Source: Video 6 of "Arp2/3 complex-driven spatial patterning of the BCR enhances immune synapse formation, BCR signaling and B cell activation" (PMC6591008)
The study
The authors film B cells touching antigen-presenting cells and test what the Arp2/3 complex, which nucleates branched actin, does in B cell receptor organisation, signalling and activation.

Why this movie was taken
It is the control for B cells given the Arp2/3 inhibitor CK-666 (Video 7). A20 D1.3 mouse B-lymphoma cells, whose receptor recognises hen egg lysozyme, were pre-treated for 1 hr with 100 µM CK-689, an inactive analogue of CK-666, then added to COS-7 cells expressing membrane-bound lysozyme fused to GFP (mHEL-GFP). White is the GFP-tagged antigen on the COS-7 cell; no B cell marker is described. Spinning disk microscopy of the contact site, one image every 12 s, played at 120 times real speed. Single panel; the caption says four representative cells, apparently shown one after another with the clock (min:s) restarting for each, though only the first and last frames were checked. They read 00:00 and 09:36. No scale bar is visible in them.

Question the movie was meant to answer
How is the antigen distributed at the contact site over about 10 min in control-treated B cells, and does that change?

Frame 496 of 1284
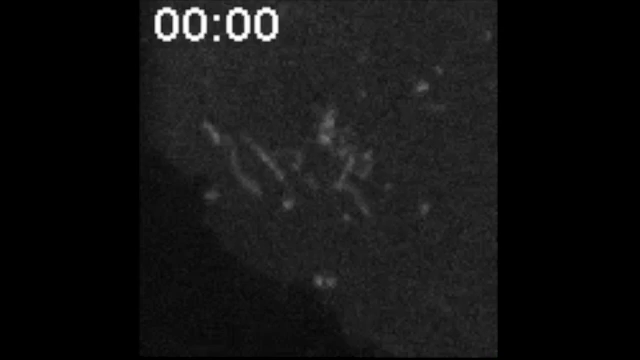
The COS-7 cell plays antigen-presenting cell here, carrying lysozyme-GFP that can move within its membrane. The A20 D1.3 B cell is unlabelled, so its receptors can be followed only through the antigen they trap. In B cells generally, receptors that bind membrane antigen gather it into microclusters, signal, and remodel cortical actin. The cell probes the opposing surface with protrusions and spreads; it then retracts them, and actin flow carries the clusters inward to coalesce at the centre. Arp2/3 supplies the branched actin for much of this (PMC8076898). CK-689 should leave Arp2/3 active, so this cell, the second of the four, helps set the baseline for how antigen is gathered.

At clock zero, antigen is locally enriched but not centralised. Most mHEL-GFP forms a faint, even layer over the COS-7 cell, which ends at the dark, cell-free corner. Near that edge lie small puncta, a brighter irregular patch and several thin, slightly curved streaks, spread around a dim middle with no dominant cluster. The streaks may be antigen captured along B cell protrusions as contact begins, but COS-7 membrane folds or ridges could look the same. The isolated spots farther out could be first touches by protrusion tips or the COS-7 cell's own vesicles. Inward movement and merging would favour receptor-driven gathering.

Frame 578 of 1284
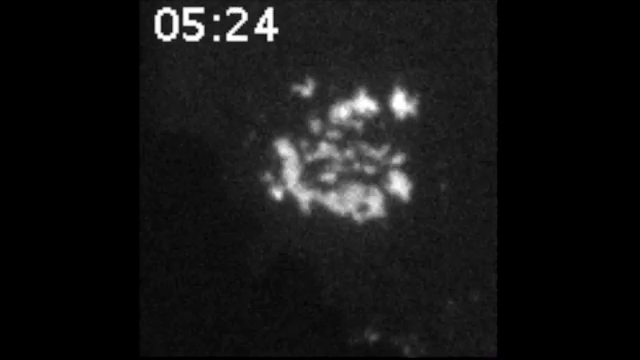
The B cell is now capturing antigen strongly and merging it into larger clusters, but has not yet pulled it into one central cluster. Within about a minute the faint streaks shorten and break into many separate mHEL-GFP puncta across the contact. At the same time, three isolated spots far from the streaks, one of them at the COS-7 edge, brighten severalfold and travel inward to become bright clusters of the rim; one of them first lengthens into a streak pointing at the contact. The edge spot covers about a third of the footprint's width by 02:24. This inward travel favours antigen held at protrusion tips and pulled in as the B cell retracts them, rather than COS-7 folds or vesicles. In another CK-689 movie of this study with labelled actin (Video 10), some early antigen streaks do lie along actin-rich protrusions.

The antigen footprint shrinks by over a quarter between 01:12 and 01:48, then changes more slowly. Neighbouring patches join, and by 05:24 those on the side toward the COS-7 edge form a nearly continuous arc around smaller, dimmer clusters, while patches on the opposite side stay apart. Actin flow, with Arp2/3 presumably active, could drive the movement and merging, though actin is not seen here.

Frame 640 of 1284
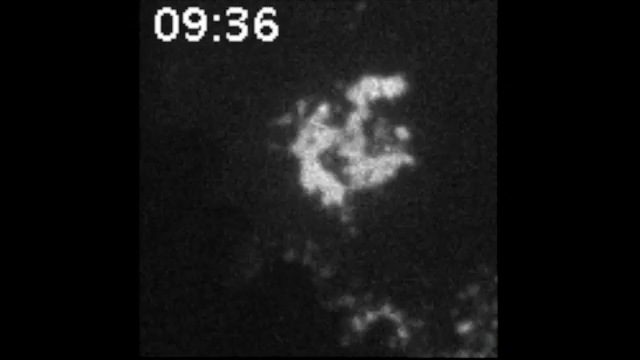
The B cell is now joining its captured antigen into one connected structure, though it still has not packed it into a compact central cluster by 09:36. By 06:12 the flank patch has fused onto the arc, and by 06:48 inner clusters line up into a bridge to the opposite side. The last large outlying patch joins that bridge around 08:12, by which time one connected structure holds nearly all the clustered antigen. By about 08:24 bright antigen fully encloses a dim pocket, which narrows but stays open as the strands around it thicken.

The arc shifts inward while the far arm stays extended, so centralisation is lopsided. Dispersed puncta beyond the arc decline, probably drawn in with their receptors. Strands merging this way fit an actin network pulling receptor-antigen clusters together, with Arp2/3 and perhaps myosin contributing, though COS-7 membrane deformation could also reshape them.

Away from the synapse, puncta accumulate near the COS-7 edge, some curving into an arc. They could be COS-7 vesicles or ruffles, or a second B cell making contact; without a B cell marker this stays open.

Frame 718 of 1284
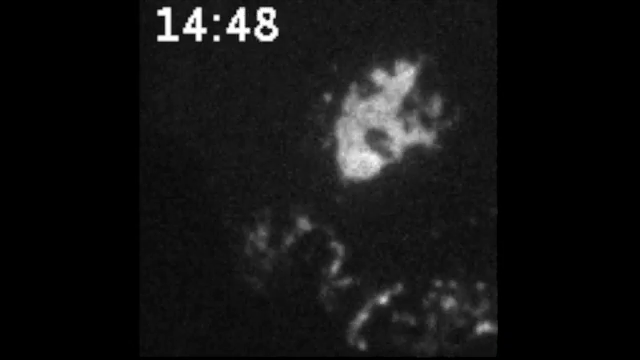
The B cell is now compacting its captured antigen into a dense mass, but around an antigen-poor hole rather than as a solid central cluster. The strands around the pocket thicken into a continuous ring. A tongue that points toward the COS-7 edge from about 11:24 is absorbed by about 13:00, leaving a bright lobe there, while the long far arm shortens and broadens into the mass. The whole antigen footprint shrinks by about a fifth. One flank stays fragmented. This slow retraction fits continuing actomyosin pulling on linked receptor clusters.

The pocket rounds up and is still open at 14:24, though smaller by 14:48. It may mark local antigen loss or exclusion, or membranes separated there. The whole structure also shifts away from the COS-7 edge. The antigen at that edge shifts partly the same way, so some of this movement is probably shared with the COS-7 cell and the rest may be B cell movement.

Two arcs now outline dark areas near that edge. They make additional B cell contacts more plausible, though COS-7 edge ruffles could look similar.

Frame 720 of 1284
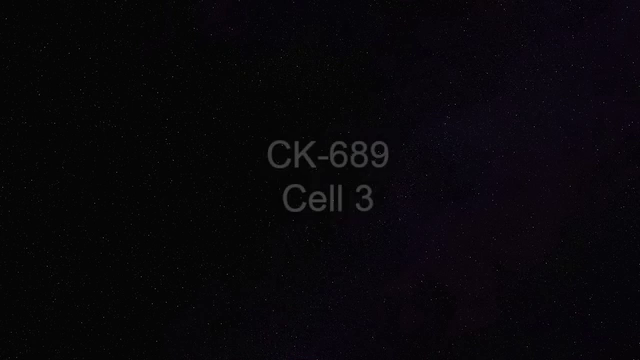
The movie now leaves this B cell for the third CK-689-treated one, so the antigen vanishing reflects a cut to a title card, not release or uptake by the cell. The cell just followed, Cell 2, is last seen at 14:48 with its captured mHEL-GFP merged into one dominant, dense mass that still surrounds an antigen-poor hole and keeps a fragmented flank. Later work from this laboratory scores a central cluster when more than 90% of clustered antigen lies in one or two clusters at the centre of the synapse (PMC8076898). This cell's single mass holds almost all of it, so a hole does not by itself mean that gathering failed. Whether the hole would have closed is unknown.

Cell 3 is a separate contact under the same inactive analogue, with Arp2/3 presumably still working. If it also merges scattered clusters inward, that gathering is probably typical of control cells. The hole and lopsided retraction may instead be peculiar to the previous cell or its patch of COS-7 membrane.

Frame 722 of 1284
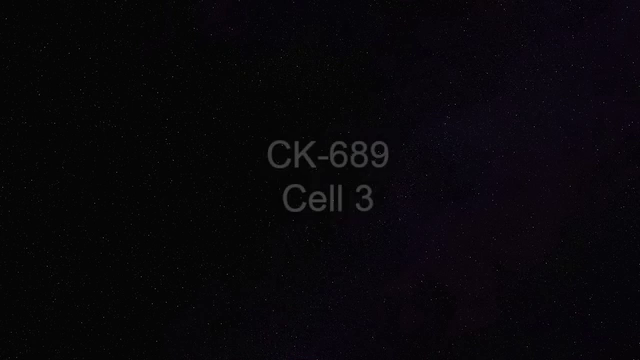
The third CK-689-treated B cell has not yet appeared, so these frames say nothing about how it handles antigen. The title card is still on screen, and its scattered specks are backdrop rather than mHEL-GFP puncta. No contact time can be read for Cell 3 until its own clock starts.

What this contact can test is set by the previous cell, which merged scattered clusters into one mass around an antigen-poor hole. If Cell 3 starts with dispersed puncta and pulls them into one compact cluster, the hole was probably particular to that earlier contact. If it also ends as a ring, antigen-poor interiors may be common even with Arp2/3 presumably active; if it stays as many separate clusters, gathering itself varies between control cells.

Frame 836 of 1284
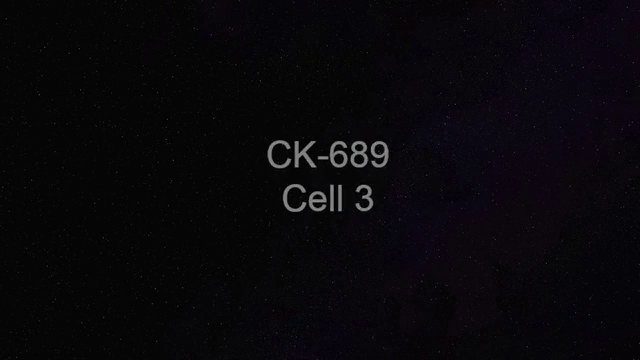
The third CK-689-treated B cell is still not in view, so nothing about its receptors, its actin or the mHEL-GFP on its COS-7 partner can be read from this interval. Only the title card is shown, its lettering brightening and then fading, which probably means the recording of this contact is about to start. No experimental time passes here: the previous cell's synapse is not evolving unseen, and Cell 3's clock has yet to appear.

The comparison set up earlier therefore stands untested. The first images of Cell 3 will matter most for how far gathering has already gone at its time zero, because a contact that opens with merged antigen could not show how its clusters first formed.

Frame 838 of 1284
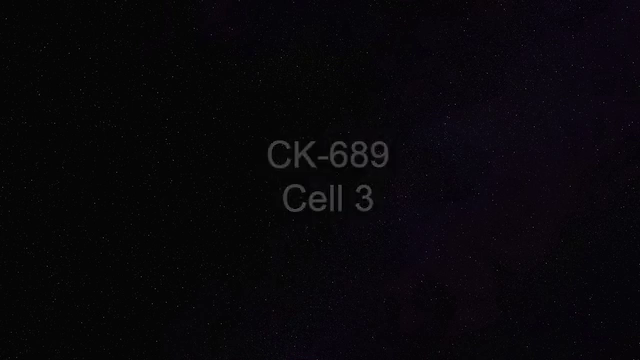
The third CK-689-treated B cell has still not come into view, so this interval adds nothing about how its receptors gather mHEL-GFP. The title card is only fading further, and its dimming is an edit between recordings rather than any loss of antigen signal. No contact time passes, and Cell 3's clock has not started.

The evidence therefore rests where the previous cell left it: antigen merged into one dense mass around a hole, with Arp2/3 presumably active. Whether such a hole is usual for control cells remains open until this next contact appears.

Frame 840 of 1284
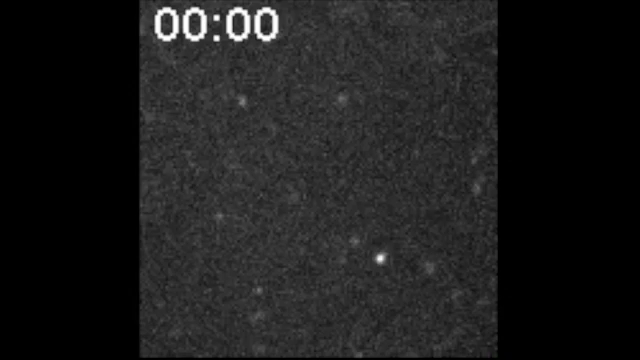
The third CK-689-treated B cell has gathered little or no antigen at its clock zero, so this recording should show its clusters forming almost from the start. The COS-7 cell carries mHEL-GFP as a dim, nearly even layer across the whole field, with only a few faint, scattered puncta and one much brighter spot. None of these outline a contact footprint, and there are no streaks or irregular patches like those at the previous cell's time zero. This B cell is therefore probably just touching down or not yet engaged.

The bright spot could be a first receptor-antigen microcluster at the tip of a protrusion, but a COS-7 vesicle or pre-existing membrane aggregate would look the same. New puncta appearing around it and then moving together would favour capture by receptors; a spot that stays alone or drifts independently would favour a COS-7 structure.

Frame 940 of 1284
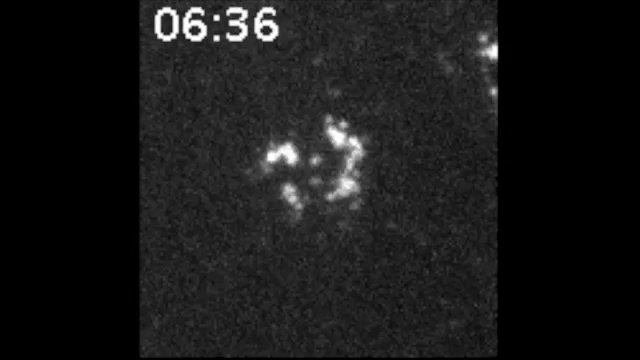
This third B cell builds its synapse from scratch: its receptors capture antigen across a broad footprint, then the clusters merge as the footprint contracts. The first grouped puncta appear by 00:24, and by 01:00 bright mHEL-GFP patches mark the rim around a faint inner mesh, probably the imprint of membrane protrusions. The patches brighten and sharpen until about 03:12, when the contact is near its widest. Afterwards the rim draws in, more along one axis than the other, and about 20 small puncta become roughly half a dozen larger clusters. At 06:36 one side joins into a continuous arc, with only two dim puncta inside.

This fits spreading followed by actin-driven contraction, though actin is unseen. Rim-first gathering recurs from the previous cell, so it is probably not peculiar to that contact. The footprint also drifts steadily, by B cell movement or COS-7 membrane flow.

The bright spot at time zero stays outside the footprint and is then lost, favouring a COS-7 structure. Toward the field's edge, another group of puncta is already present by 01:24 and condenses over the next minute, probably a second B cell contact.

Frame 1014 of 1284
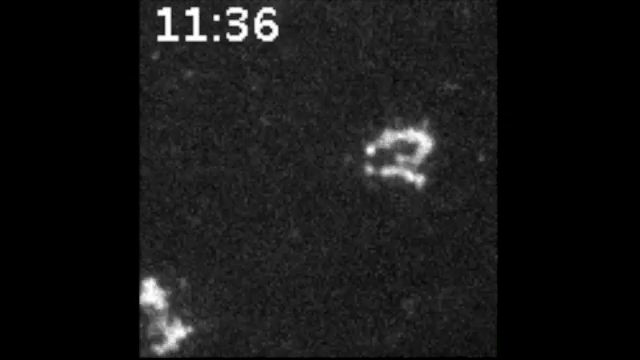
The third B cell keeps gathering its captured antigen by contracting and fusing clusters, though the result is strands around gaps rather than a solid disc. The path is not smooth: the bright arc of 06:36 holds for only about two images, thins into patches by 07:00, partly rejoins by 07:48 to 08:00 and parts again at 08:12, so its links fluctuate. Dimmer antigen still joins much of it, so a full break is uncertain. The footprint then tightens, one flank cluster fuses with its neighbour by 10:48, and by 11:36 the patches have become a smooth, hooked strand facing a second one, around antigen-poor gaps. These two strands hold almost all the clustered antigen, whereas at 10:00 the two largest clusters held about two thirds to four fifths of it. That rapid change fits receptor clusters being pulled along contractile actin or membrane folds, although a shift in focal plane could also thin the strands.

An antigen-poor interior recurs here, so the previous cell's hole was probably not peculiar to it, even with Arp2/3 presumably active.

The earlier reading of drift needs revising: a neighbouring cluster group leaves the field as another enters from the opposite side, matching the synapse's direction. Shared movement of the COS-7 cell or stage is likelier than B cell crawling.

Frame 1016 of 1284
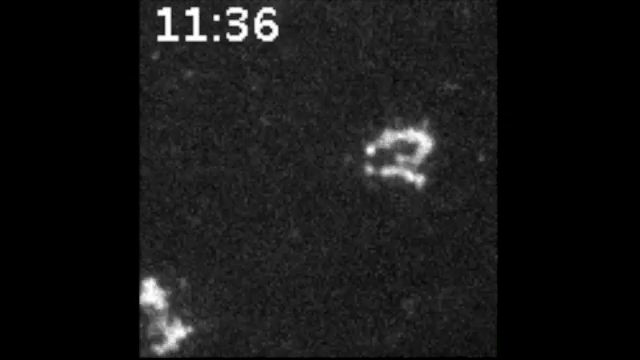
The third B cell's synapse has not visibly changed, and the clock still reads 11:36, so this is the same time point repeated and no biological time has passed. The captured mHEL-GFP still forms a hooked strand facing a second, shorter one across an antigen-poor gap, and the neighbouring cluster group, probably another B cell contact, is also the same. The lack of change therefore does not show that the receptor clusters have stopped moving or that the synapse has become stable.

Whether the thin strands reflect contractile pulling, membrane folding or a change in focus also stays open. Strands that closed together at later clock times would favour continued gathering by the B cell, while a return to broad patches would favour focus or a reversible link.

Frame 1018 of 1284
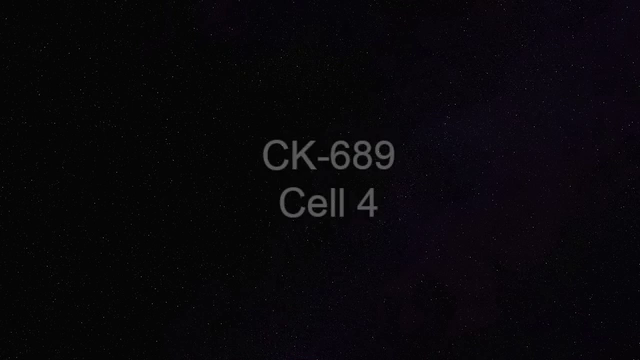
The movie leaves the third CK-689-treated B cell here, so its mHEL-GFP disappears through a cut to the Cell 4 title card, not because the B cell released or internalised it. That cell is last seen at 11:36 with nearly all its captured antigen drawn into a hooked strand facing a shorter one, an open form rather than a solid disc. The test proposed in the last note, whether the strands close or loosen later, cannot be made because no later time points are shown.

The two completed contacts just followed agree on rim-first clusters that move inward and fuse around an antigen-poor interior, with Arp2/3 presumably active. Each ends with almost all its antigen in one or two structures, but their forms differ, a dense mass with a hole in one and thin strands in the other. Cell 4 can show whether a solid central cluster also occurs, and should be compared with the others at matching times.

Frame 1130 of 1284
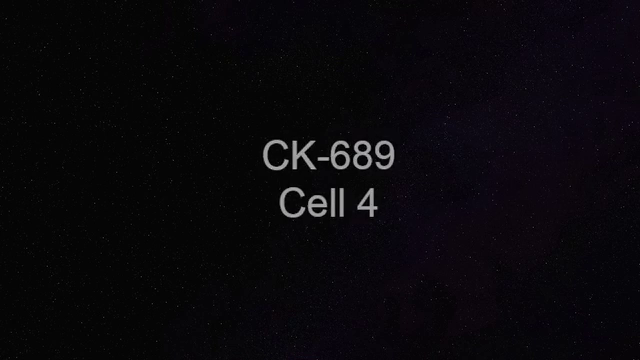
The fourth CK-689-treated B cell has not yet come into view, so this interval says nothing about how its receptors gather mHEL-GFP. Only its title card is shown, brightening and then fading. No contact time passes, and the third cell's synapse is not being followed further.

Whether a control B cell with Arp2/3 presumably active can pack its antigen into one compact central cluster therefore stays open. Cell 4's first image will show whether its receptors have already clustered antigen at its time zero. If they have, this contact can test inward movement and merging, but not whether gathering starts at the rim as it did in the third cell.

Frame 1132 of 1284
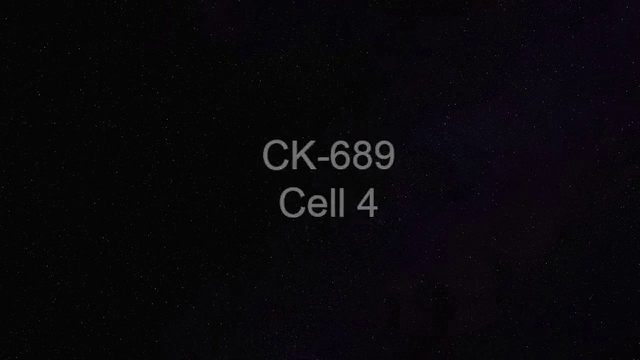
The fourth CK-689-treated B cell is still not in view, so this interval says nothing about how its receptors gather mHEL-GFP. Only the title card is shown, fading further, and no contact time passes; the dimming is an edit between recordings, not loss of antigen from a synapse.

The question for this last control contact therefore stands as before: whether a B cell with Arp2/3 presumably active can pack its antigen into one compact central cluster, or again leaves an antigen-poor interior as the two previous cells did.

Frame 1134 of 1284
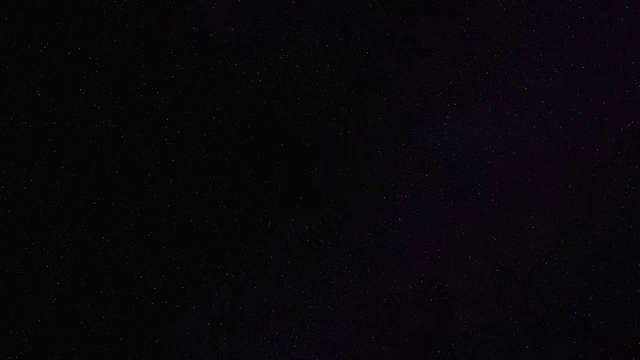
The fourth CK-689-treated B cell has still not come into view, so its receptors, its actin and the mHEL-GFP on its COS-7 partner remain unobserved. The title lettering has now gone, leaving only the card's dark, speckled backdrop; those specks are not antigen puncta, and the darkness is not a COS-7 cell without antigen. No clock is shown, so no contact time has passed.

The biological evidence is unchanged: the two previous control contacts gathered antigen into merged clusters around antigen-poor gaps, with Arp2/3 presumably active. Cell 4's opening image should come next, and what it shows at its time zero will decide whether this contact can test how clusters first form or only how they merge afterwards.

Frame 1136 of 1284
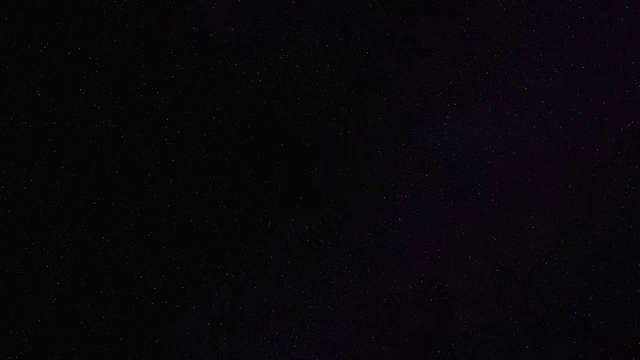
The fourth CK-689-treated B cell is still not in view, and nothing has changed since the last note: only the empty backdrop of the title card is shown, with no clock, so no contact time has passed. The frames therefore say nothing about whether its receptors have begun to gather mHEL-GFP on the COS-7 cell.

The last note expected Cell 4's opening image next, but it has not yet appeared. The open question is unchanged: whether a control B cell with Arp2/3 presumably active can pack its antigen into one compact central cluster, or again leaves antigen-poor gaps as the two previous cells did.

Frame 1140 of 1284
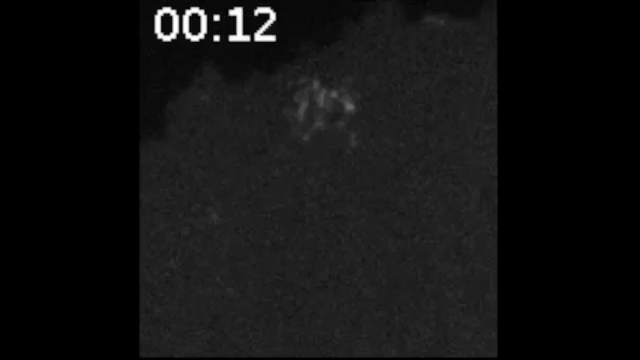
The fourth B cell lands on its COS-7 partner within this single 12 s step, and its receptors probably begin trapping antigen at many small sites at once. At clock zero mHEL-GFP is a dim, nearly even layer with a few faint spots. By 00:12 a compact patch of short streaks and puncta, partly linked into an open mesh, has appeared just inside the COS-7 edge. This contact can therefore test how clusters first form.

The mesh probably traces B cell protrusions, whose receptors hold antigen where they touch and leave dim gaps between. COS-7 membrane buckling under the B cell could add to the signal. Because the streaks appear with the contact, pre-existing COS-7 folds become a less likely source of the similar streaks at Cell 2's time zero. One faint spot at clock zero lies where the patch's edge-side streak forms, so it may mark first touch. Streaks are spread through the patch, with no clear rim yet.

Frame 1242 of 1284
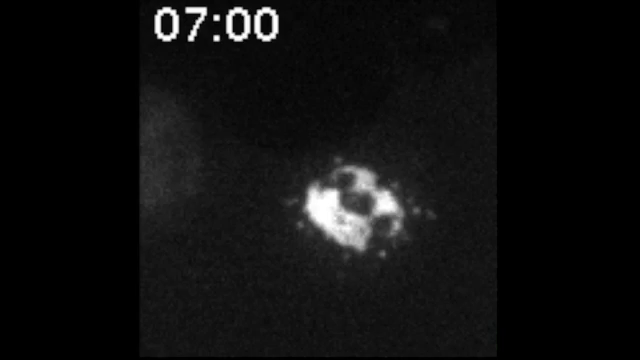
The fourth B cell spreads, then rapidly gathers antigen into a dense, contracted mass, but its links break and re-form, leaving holes rather than a solid central cluster. The patch widens by about half between 00:12 and 00:36. By 01:12 its receptors have turned the faint mesh into bright mHEL-GFP clusters, strongest at the rim, so rim-first gathering recurs. Clusters coarsen by 02:24, join into broad patches by 03:36, and draw in by 04:36. Signal in the contact rises about elevenfold from 00:24 to 04:48 and then levels off, so later changes are mostly rearrangement of antigen already captured. The main footprint contracts little from there: a channel divides the antigen into two masses from 05:24 to 06:36, and bridges rejoin them around several pockets by 07:00.

This fits spreading, then actomyosin pulling on linked clusters, with Arp2/3 presumably active; the pockets could be receptor-poor zones or separated membranes. Small puncta scattered outside the main mass from 03:36 may be newly captured antigen.

The COS-7 edge blurs and recedes as the synapse shifts the same way. A spot outside that edge moves far less than the synapse, so stage drift is unlikely, and COS-7 retraction or lifting probably contributes more than B cell crawling. A dim, rounded body about as wide as the synapse also comes into view beside it; it could be another cell or a thicker part of the COS-7 cell.

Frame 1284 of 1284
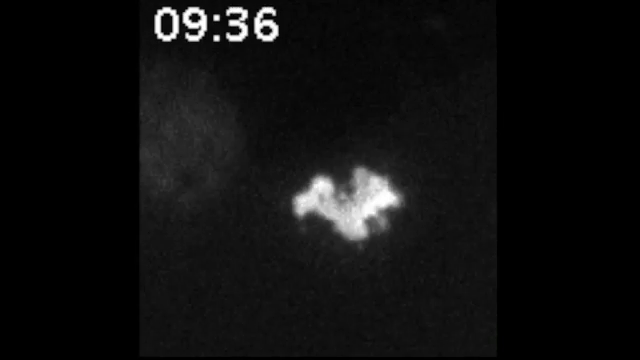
The fourth B cell ends by joining nearly all its captured antigen into one connected, lobed mass. It loses its central hole by opening the ring rather than by closing it evenly. Until 07:48 the receptors hold mHEL-GFP in bright patches around that hole. The thin far-side bridge then fragments, and by 08:48 the ring is open on that side. The remaining arms thicken and merge, leaving a notch by 09:36, so the holes in the last note were largely transient.

Most surrounding puncta disappear, probably drawn in with their receptors, though loss of focus could hide some. The footprint loses about a quarter of its area from 07:12 and does so unevenly: nearly round at 08:12, it is about one and a half times as long as it is wide at 09:36. This fits uneven actomyosin pulling on linked receptor clusters, with COS-7 membrane deformation possibly helping.

The three control contacts followed here thus share inward gathering and merging, with Arp2/3 presumably active. Each puts almost all its clustered antigen into one or two structures, as the published measure of a central cluster requires (PMC8076898), but none is a rounded, solid disc. Whether CK-666 impairs this requires Video 7.

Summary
The A20 D1.3 B cells gather mHEL-GFP from the COS-7 membrane, presumably by trapping it with their receptors and pulling linked receptor–antigen clusters together. In B cells generally, protrusions make first contact and are then retracted, and Arp2/3-dependent actin flow moves clusters inward (PMC8076898); actin and receptors are not visible here. The notes follow Cells 2–4; Cell 1, shown before them, was checked for this summary.

Cell 1 spreads from a few clusters to a broad, dense meshwork by about 10 min, and is still spread out at 16:48. Cell 2 starts with streaks and outlying spots that move in to form the rim, makes an arc by 05:24, encloses a pocket by about 08:24 and holds a dense mass around a hole at 14:48. Cell 3 starts almost unclustered, is near its widest at 03:12, then contracts to two facing strands by 11:36. Cell 4 forms a streaky mesh within 12 s, bright rim clusters by 01:12 and broad patches by 03:36; its ring opens by 08:48, leaving one lobed mass at 09:36.

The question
Antigen does change distribution: dispersed puncta become bright clusters, often at the rim first, that move inward and merge. The share of clustered antigen in the largest structure rises from about a fifth in the first two minutes to almost all of it by about 10 min in Cells 2 and 4. In Cell 3 it is about half at 10:00 and almost all at 11:36. Cell 1 merges more loosely and does not contract.

By the published measure, more than 90% of clustered antigen in one or two central clusters (PMC8076898), Cells 2–4 come close to or reach a central cluster, though none is a solid disc. Under CK-666 (Video 7), the two largest clusters hold only about half to two thirds at the end. With control siRNA (Video 4) they hold about nine tenths or more at 10 min, some as solid discs. The movie therefore answers clearly that antigen is gathered, with variation between cells. These are four chosen cells per movie, and focus or COS-7 movement may alter shapes.

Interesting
First, early antigen lies in streaks and outlying spots that travel inward in Cell 2. B cell protrusions probably capture antigen along their length or at their tips and then retract. In Video 10, also CK-689, some streaks lie along actin-rich protrusions. I am fairly sure; faster two-colour imaging with an actin inhibitor added mid-contact would test it.

Second, links between clusters are reversible: Cell 4's antigen splits in two from 05:24 to 06:36 and rejoins by 07:00. Cell 3's arc only fluctuates. Clusters may be under competing pulls. I am sure of Cell 4's split, less of its cause. Volumetric imaging would exclude focus changes; myosin inhibition would test force.

Third, antigen-poor interiors recur in Cells 2–4, persisting in Cell 2 but opening out in Cell 4. They could mark antigen extraction, receptor-poor zones or separated membranes. The gaps are clear, their cause a guess. Membrane and receptor labels could show separation or exclusion, and antigen inside the B cell would support extraction.

